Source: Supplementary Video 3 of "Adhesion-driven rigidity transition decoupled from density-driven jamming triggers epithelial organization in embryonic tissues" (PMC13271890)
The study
The authors alter cell fraction (Φ, cell density) and relative surface tension (α, from cell–cell contact angles) in the blastoderm, using drugs and light-controlled proteins, and ask how each relates to tissue material state and organization.

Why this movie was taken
To follow individual contacts in deep cells of live embryos. Magenta: α-catenin-citrine (membranes). Cyan: dextran-647 (interstitial fluid). Yellow shading: one marked cell–cell contact per panel (an overlay). Four panels, printed with the authors' regime names; treatments matched by border colour to Video 2. Top left (pink): untreated wild type, 50% epiboly. Bottom left (blue): 50% epiboly with opto-RhoGEF (light-driven contractility) plus mannitol (to add interstitial fluid). Top right (green): 50% epiboly with opto-zGrad (light-driven α-catenin degradation) plus ouabain (to reduce fluid). Bottom right (orange): wild-type dome stage plus mannitol. Confocal sections every 10 s; printed clock 00:00 to 11:30, read as min:s. Scale bar 20 µm.

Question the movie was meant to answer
How does the length of individual cell–cell contacts behave over time in each condition, and does this differ between panels?

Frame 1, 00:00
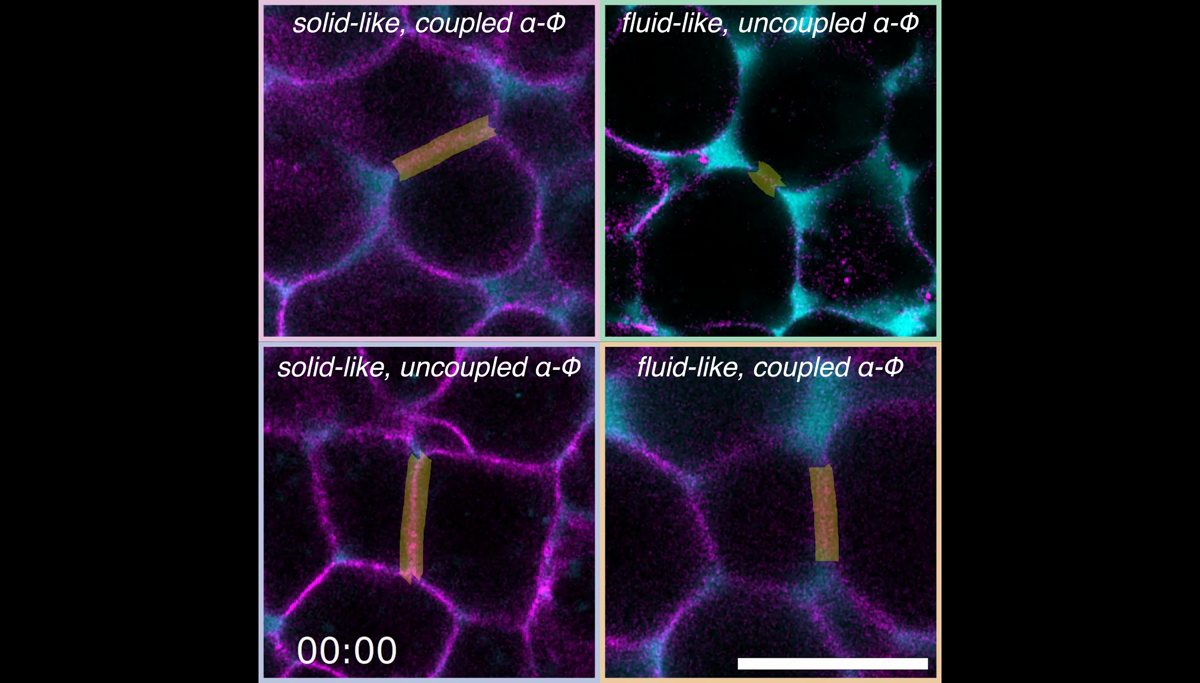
Deep cells of the zebrafish blastoderm form a loosely packed tissue, with interstitial fluid filling the gaps where cells meet. Each contact's length reflects a balance: cadherin–catenin adhesion and lowered cortical tension at the interface spread it, while actomyosin tension along the free, fluid-facing surfaces rounds the cells up. Earlier work on this tissue expresses the balance as α, the ratio of contact tension to twice the cell–fluid tension, and uses the variation of contact length over 10 minutes as a readout of contact dynamics (PMC8055543). Contacts that hold their length keep neighbours together; contacts that shrink, vanish and reform let cells exchange neighbours. The treatments try to separate adhesion and tension (α) from packing (Φ).

At this starting point all four marked contacts exist, but they differ. Wild-type cells at 50% epiboly share a contact of about 11 µm, with dextran mostly confined to corners. Opto-RhoGEF plus mannitol cells are polygonal, with straight α-catenin-rich interfaces, a marked contact of about 12.5 µm and only small fluid pockets in this plane. Opto-zGrad plus ouabain cells are strikingly round and touch over only about 3.5 µm; their α-catenin is patchy and partly punctate, consistent with its degradation, and fluid still fills sizeable corners despite ouabain. Dome-stage mannitol cells share about 10 µm, capped by a broad fluid pocket. One frame cannot show stability, so a long contact may still prove transient.

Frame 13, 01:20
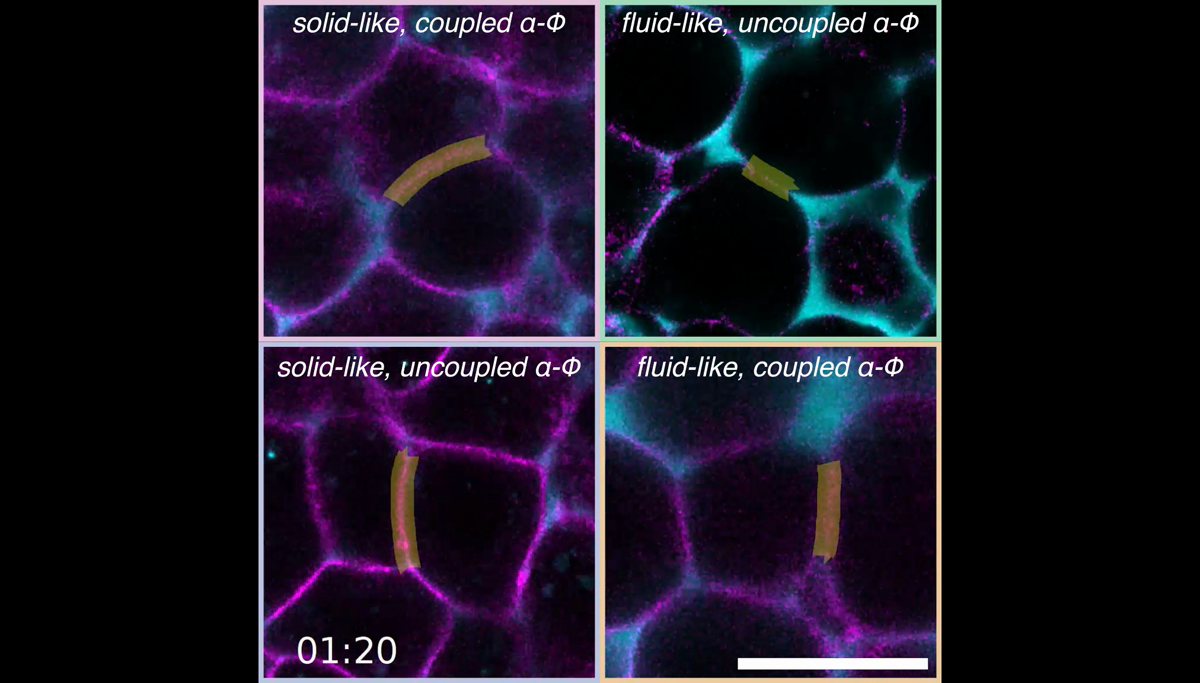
In the α-catenin-depleted tissue (opto-zGrad plus ouabain), the marked pair cannot hold a fixed interface. Their contact shortens from about 3.5 to 2.5 µm by 00:30, lengthens, slips back around 00:50, then spreads to about 5.5 µm, roughly doubling. With the cadherin–actin link weakened, small changes in cortical tension or neighbour position can probably peel or press the membranes apart and together. The small cell beside them now shows a smaller profile ringed by dextran, so it may have lost contacts or moved partly out of the focal plane.

The other three contacts wander by about 2 µm, a much smaller fraction of their length and with jumps between successive sections that may be partly tracing error. Wild-type cells keep about 10.5–12 µm although their interface bows toward one partner, probably from unequal pressure. Opto-RhoGEF cells keep about 12–13.5 µm while a thin membrane arc at one end, perhaps a bleb, disappears by 00:40. Dome-stage mannitol cells share about 9.5–11.5 µm, jumping up at 01:10 and back to 10.5 µm at 01:20 where the interface is blurred, so their "fluid-like" label is not yet clearly evident in this contact.

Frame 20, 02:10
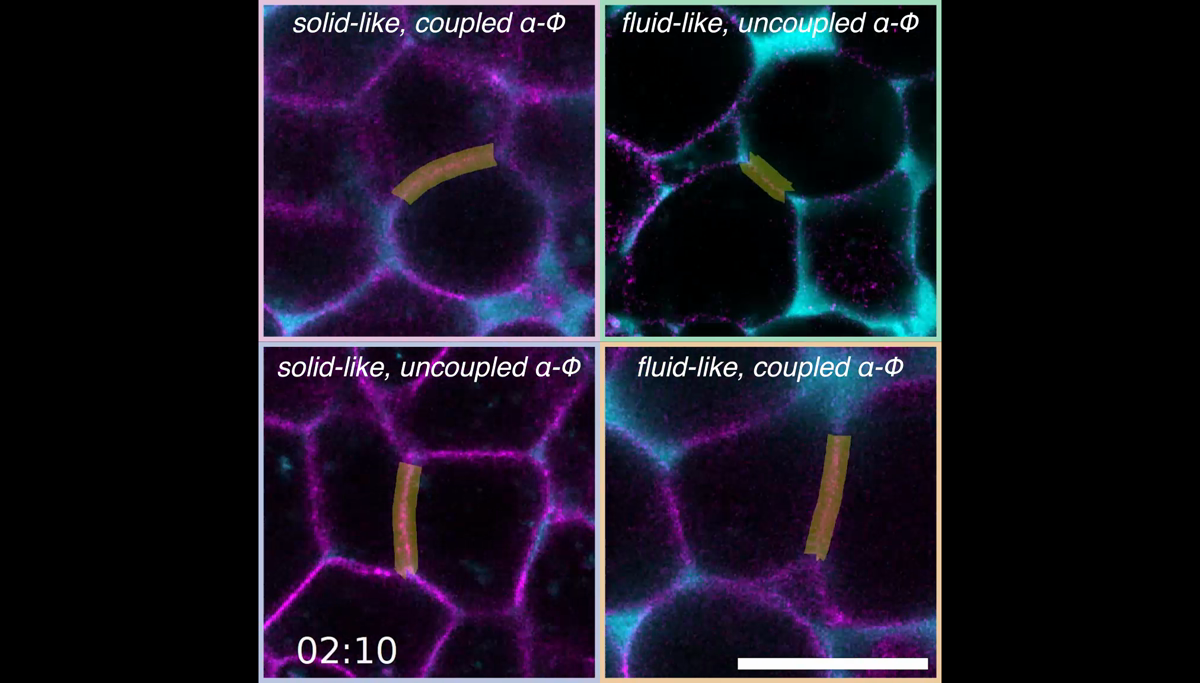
In the dome-stage mannitol tissue, the marked pair now spreads its contact, from about 10.5 to 13 µm by 01:40, then plateaus. Growth is mostly at the fluid-facing end, where the dextran pocket shrinks, so the membranes are probably zippering together and displacing fluid sideways or out of this plane; sliding through an oblique interface could add to the change. Unlike the brief jump before it, this gain is held over several sections, so it is the first clear sign that this contact is labile.

The α-catenin-depleted pair keeps a short contact, touching 6 µm, dipping to about 4.5 µm and returning to about 5.5 µm, while its surroundings rearrange faster. A small membrane-bounded profile replaces the fluid corner at one end by 01:50, and a new pocket opens above. The small neighbouring cell widens again, leaving thinner dextran seams, so its earlier shrinkage was reversible, through reshaping or movement in depth.

Wild-type (about 11–12 µm) and opto-RhoGEF (about 11.5–12.5 µm) cells hold their contacts within roughly 1 µm.

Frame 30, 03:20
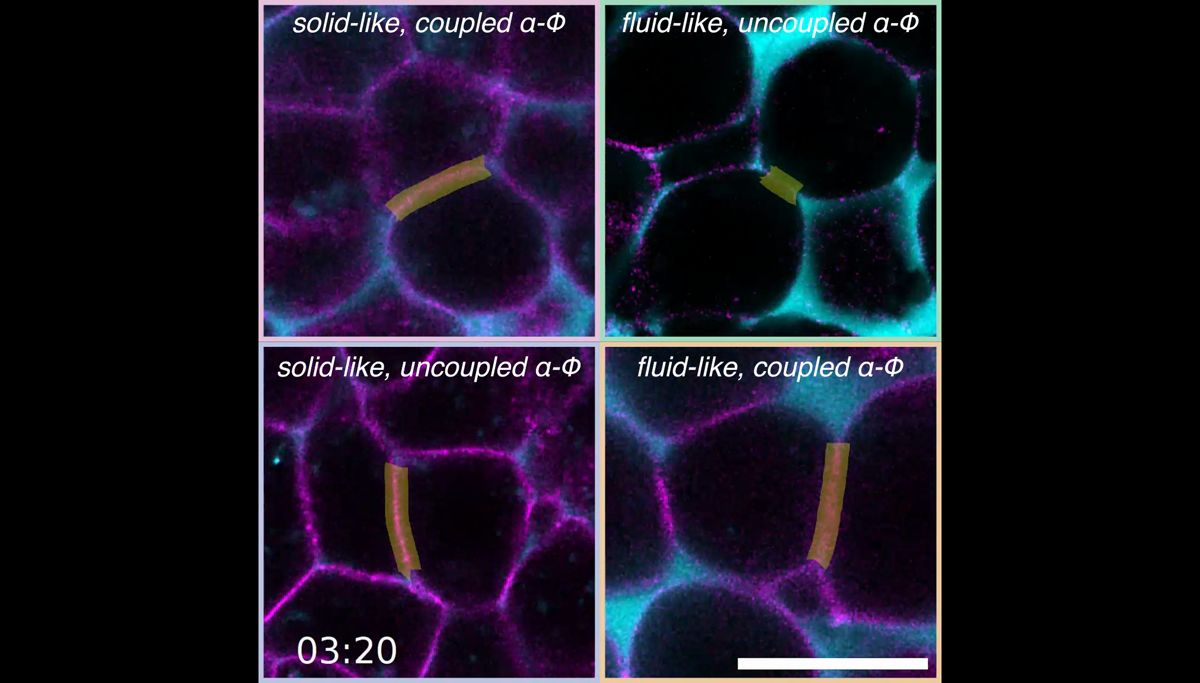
The α-catenin-depleted pair is losing its contact again. It holds about 6 µm until 02:40, drops to about 4 µm by 03:00 and recovers only to 4.5–5 µm. Weak cadherin–actin coupling probably lets local pulls peel the membranes apart. Beside the contact, the small wedged profile becomes dextran-free and widens, so a cell is probably entering this plane and may be helping to pry the pair apart. A round, dextran-excluding profile also appears in the far fluid seam at 02:40, either a bleb or the tip of another cell.

In the dome-stage tissue, the marked contact dips from about 13.5 to 12 µm and returns to about 13 µm, although the dextran pocket at its end enlarges again. This weakens my earlier zippering explanation: pocket size and contact length are not simply linked in this plane.

Wild-type cells keep about 11 µm while their interface flattens, suggesting the pressure difference has eased. Opto-RhoGEF cells keep about 11.5–12 µm despite tilting and a small membrane loop forming at a nearby corner.

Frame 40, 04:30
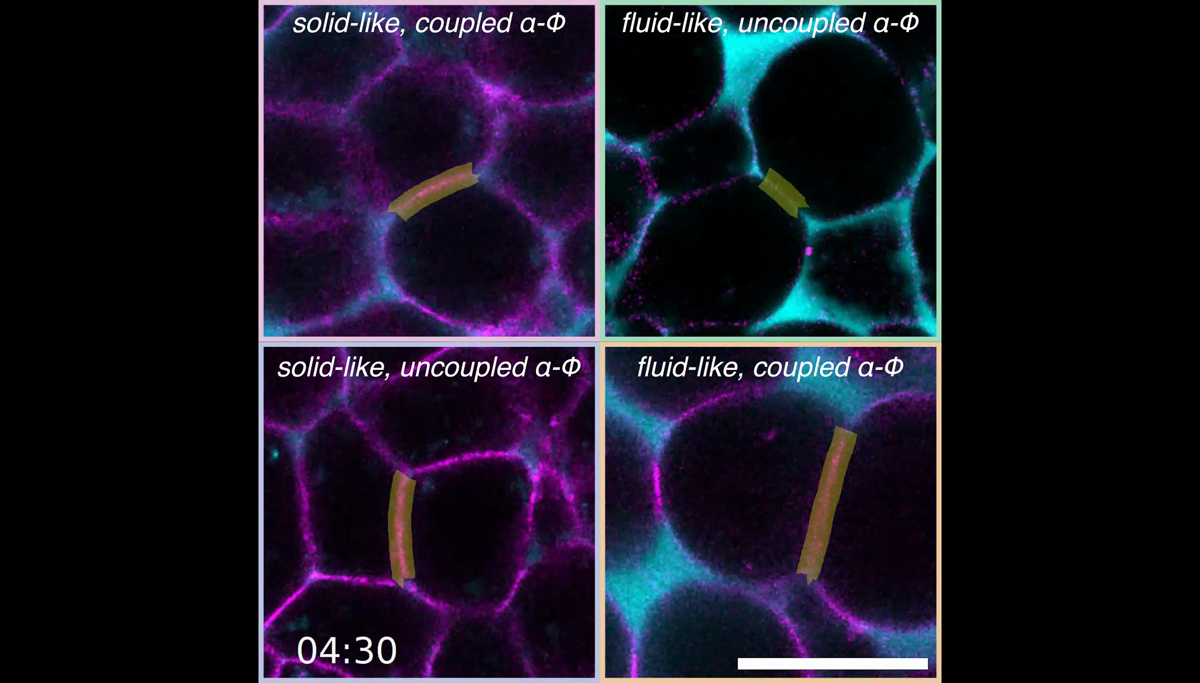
The dome-stage mannitol tissue trades contact from one side of a cell to the other. The marked pair holds about 12.5–13.5 µm until 03:40, then lengthens steadily to about 16 µm, the longest so far. Over the same interval the partner that borders both interfaces loses contact with its opposite neighbour: that α-catenin-rich interface shortens from about 8–9 to 7 µm as fluid corners open at both its ends and the cell's free surface rounds. At the marked contact both ends advance: the fluid pocket at one end narrows, and the small profile wedged at the other recedes and blurs. Adhesive spreading probably contributes, but withdrawal of that wedged cell or cell movement through the plane could also lengthen the interface.

The α-catenin-depleted pair nearly separates, down to about 3 µm at 03:30–03:40, then re-spreads to about 5–5.5 µm by 04:30. The wedged cell keeps widening during this recovery, so my idea that it pries the pair apart looks wrong. The small neighbour blurs under dextran haze around 03:50, then sharpens and enlarges, suggesting that it shifts in and out of the plane.

Opto-RhoGEF cells keep about 11–12 µm although their interface curves and tilts. The wild-type contact shortens from about 11 to 9 µm at 04:00 and 04:20 and recovers to nearly 10 µm; whether this is a trend is unclear.

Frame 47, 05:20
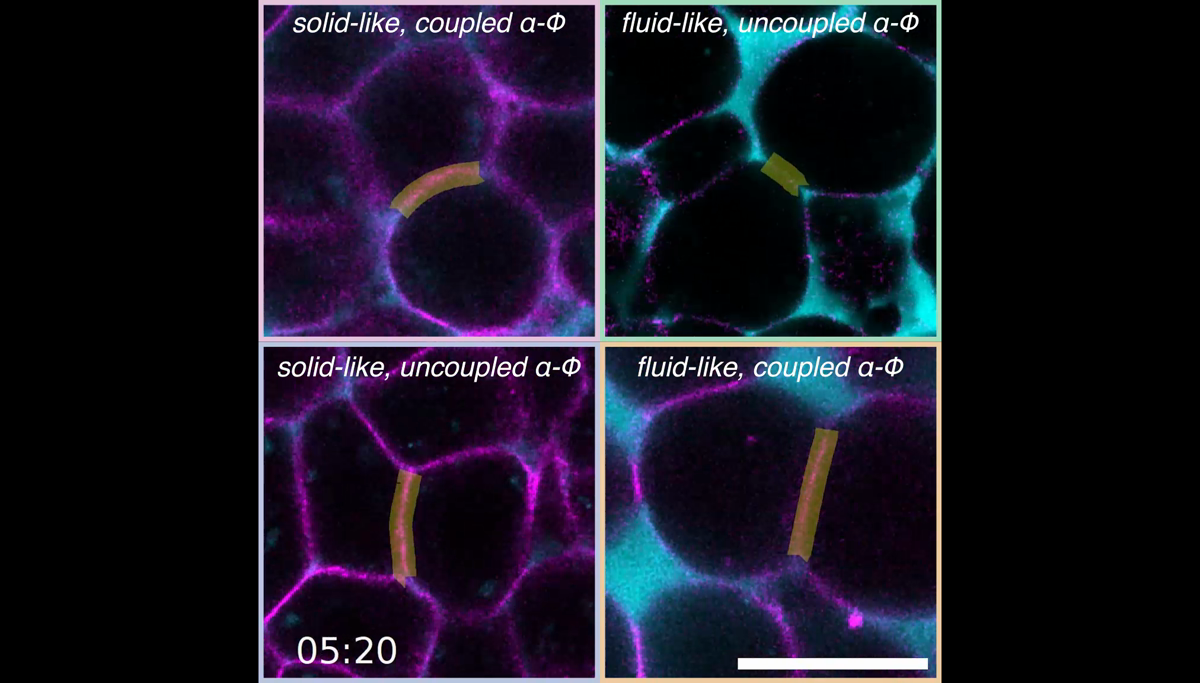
The dome-stage mannitol pair gives back most of its recent gain: its contact shortens steadily from about 16 to 14 µm. The fluid-facing end barely moves. Loss occurs at the opposite end, where the wedged cell's corner pushes back between the partners. Advance and retreat of that third cell, or its movement through the plane, therefore probably accounts for much of the change, favouring that over adhesive spreading alone. The partner's interface with its opposite neighbour keeps peeling as well, from about 7 to 5 µm, while the fluid corner below it grows, so this cell is now losing contact on both sides. A bright α-catenin spot on one partner's surface, seen intermittently since 00:50, returns strongly from 04:50; its nature is unclear.

The α-catenin-depleted pair holds about 5.5 µm until 05:00, then slips to about 4.5 µm. Meanwhile the small neighbouring cell presses against both partners, its dextran seams thinning to narrow α-catenin-lined borders by 05:10, so close apposition grows here even as the marked contact shrinks. On the other side, fluid widens between the formerly wedged cell and the upper partner around 05:00. A round, dextran-free profile, a bleb or cell tip, enters the nearby fluid by 05:20.

Opto-RhoGEF cells keep about 11–12 µm. Wild-type cells stay near 10–10.5 µm while their interface bows again, so the earlier shortening has not continued.

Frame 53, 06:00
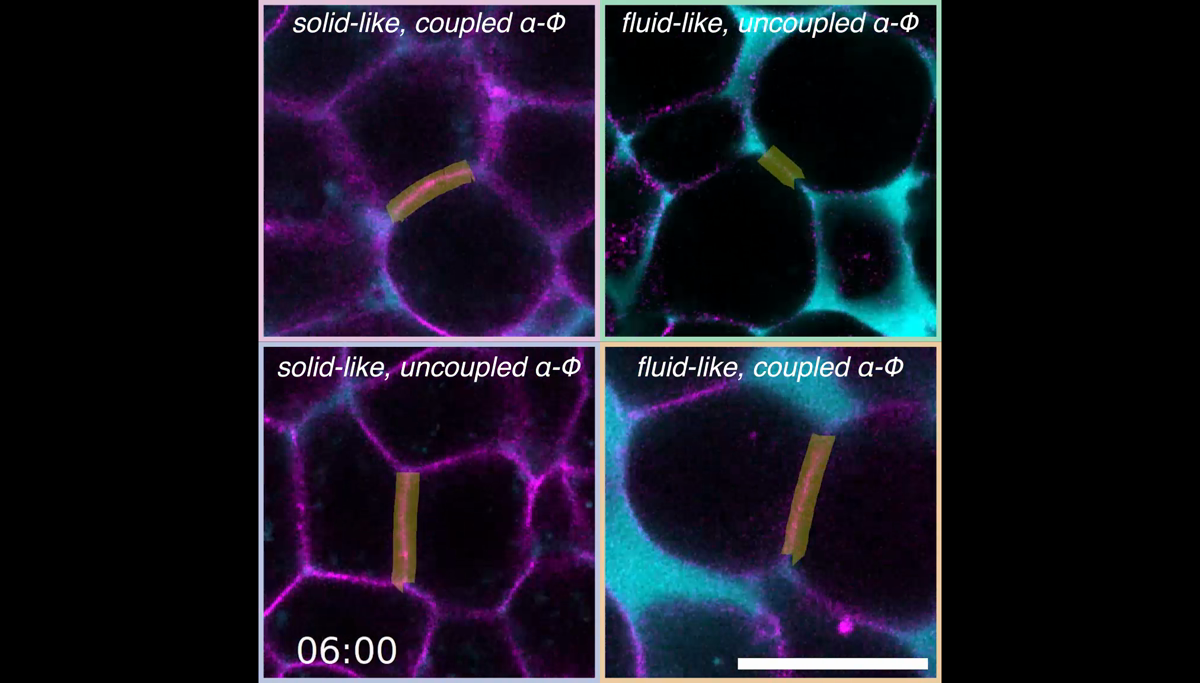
The dome-stage mannitol tissue completes the loss of a contact beside the marked pair. The partner farther from the bright α-catenin spot shared an α-catenin-rich interface with a neighbour on its opposite side, and this interface, already shortening for over two minutes, falls from about 5 µm at 05:30 to 1.5 µm at 05:50 and is gone by 06:00, replaced by a continuous dextran channel joining two formerly separate pockets. Fluid also advances along the cell's lower side. With mannitol-expanded interstitial space, weak adhesion probably lets such contacts peel apart, though the neighbour could have slipped out of plane. The marked contact itself survives, dipping from about 14.5 to 12.5–13 µm and returning to about 13.5–14 µm, so lability differs between contacts of one cell.

The α-catenin-depleted pair dips to about 4 µm at 05:30, then recovers to about 5 µm. The small neighbour's close apposition is beginning to fail: by 06:00 dextran haze thickens around its shrinking, blurring profile, suggesting detachment and movement in depth. The bleb-like profile has vanished.

Wild-type (about 10 µm) and opto-RhoGEF (about 11–11.5 µm) interfaces straighten without changing length appreciably.

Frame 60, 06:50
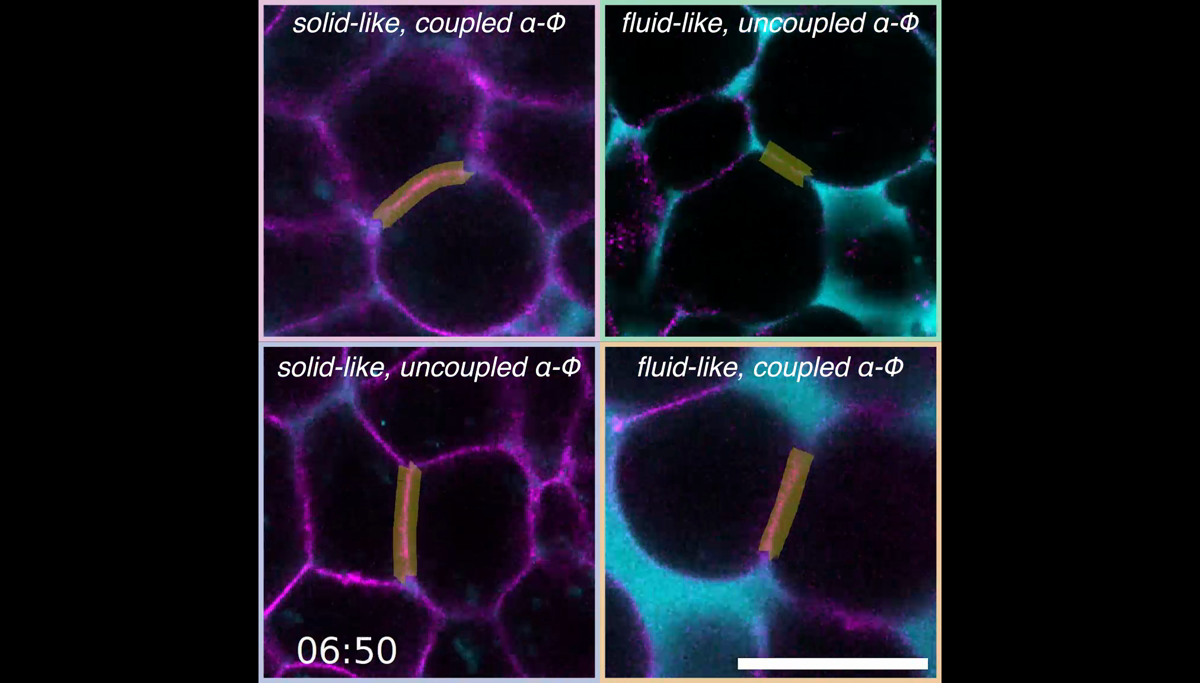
The dome-stage mannitol pair gives up contact mainly from its fluid-capped end. After 06:10 the interface shortens steadily from about 14 to 11.5–12 µm, and the dextran pocket follows the retreating edge, so the membranes are probably peeling apart under weak adhesion, though oblique sectioning could contribute. The wedged cell does not advance; dextran takes its place at the other end by 06:50, leaving fluid at both ends, so my emphasis on that third cell cannot explain this loss. The bright α-catenin spot fades by 06:50, through dispersal or loss from focus.

The α-catenin-depleted pair holds about 4.5–5.5 µm while its neighbours shift more. Dextran haze spreads over the small neighbour, consistent with its continued departure from the plane, and from 06:20 an irregular, dextran-free lobe enters the fluid on its far side, either another cell or a protrusion.

Wild-type cells lengthen their bowed interface from about 10 to 11 µm, so their earlier shortening was a reversible fluctuation. Opto-RhoGEF cells still hold about 12 µm.

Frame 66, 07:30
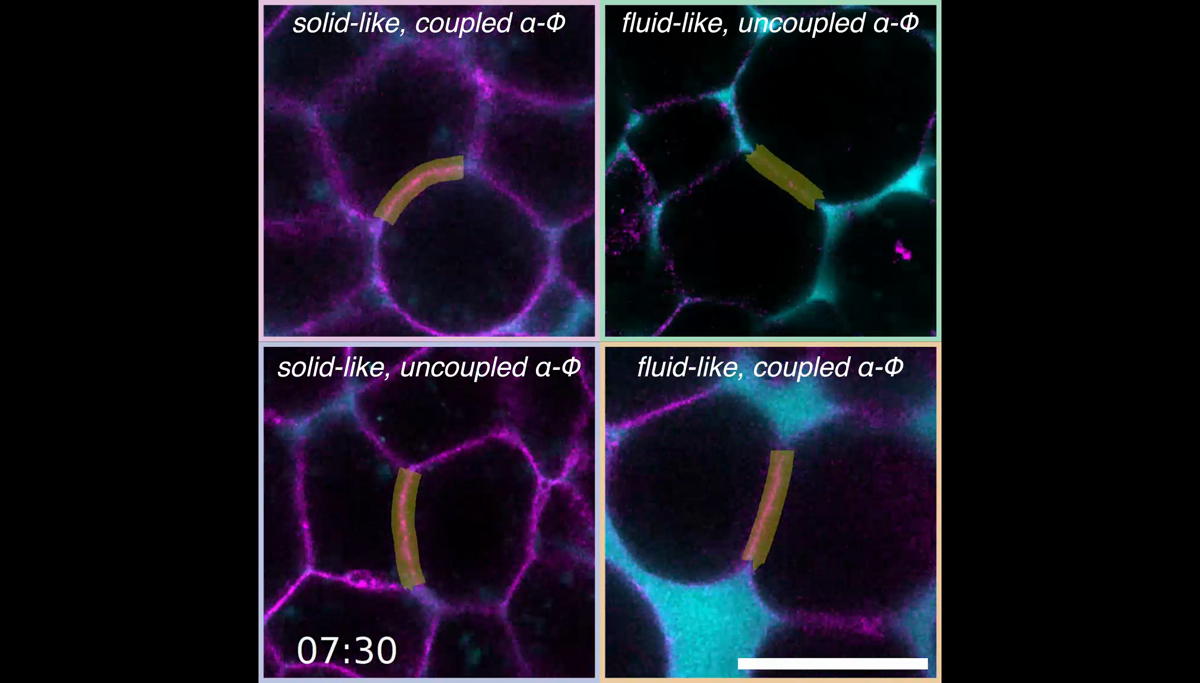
The α-catenin-depleted pair now spreads its contact almost continuously, from about 5.5 µm to 7 µm by 07:10 and about 9 µm by 07:30, the longest so far. Both ends advance. Around them, the large fluid corner narrows to thin dextran seams as a broad dextran-free profile fills it. This profile is probably a different cell: it grows from the far side, where the irregular lobe entered, while the small neighbour's α-catenin puncta dwindle to a patch at its margin. Depth could hide a link between the two. Cells crowding into the space may press the weakly adhesive partners together, but a shift in depth could also cut a wider part of their interface. A bright α-catenin cluster travels in within the incoming profile; it may be internalized or aggregated protein. So reduced α-catenin makes the contact labile without preventing extensive contact.

The dome-stage mannitol pair stops retreating and regains about 1 µm, reaching roughly 12–13 µm. Wild-type cells keep about 10.5–11 µm while their interface bows further. Opto-RhoGEF cells keep about 12.5 µm with slight curving, apart from a brief dip to about 11 µm at 07:00: shape changes, but contact length is largely conserved.

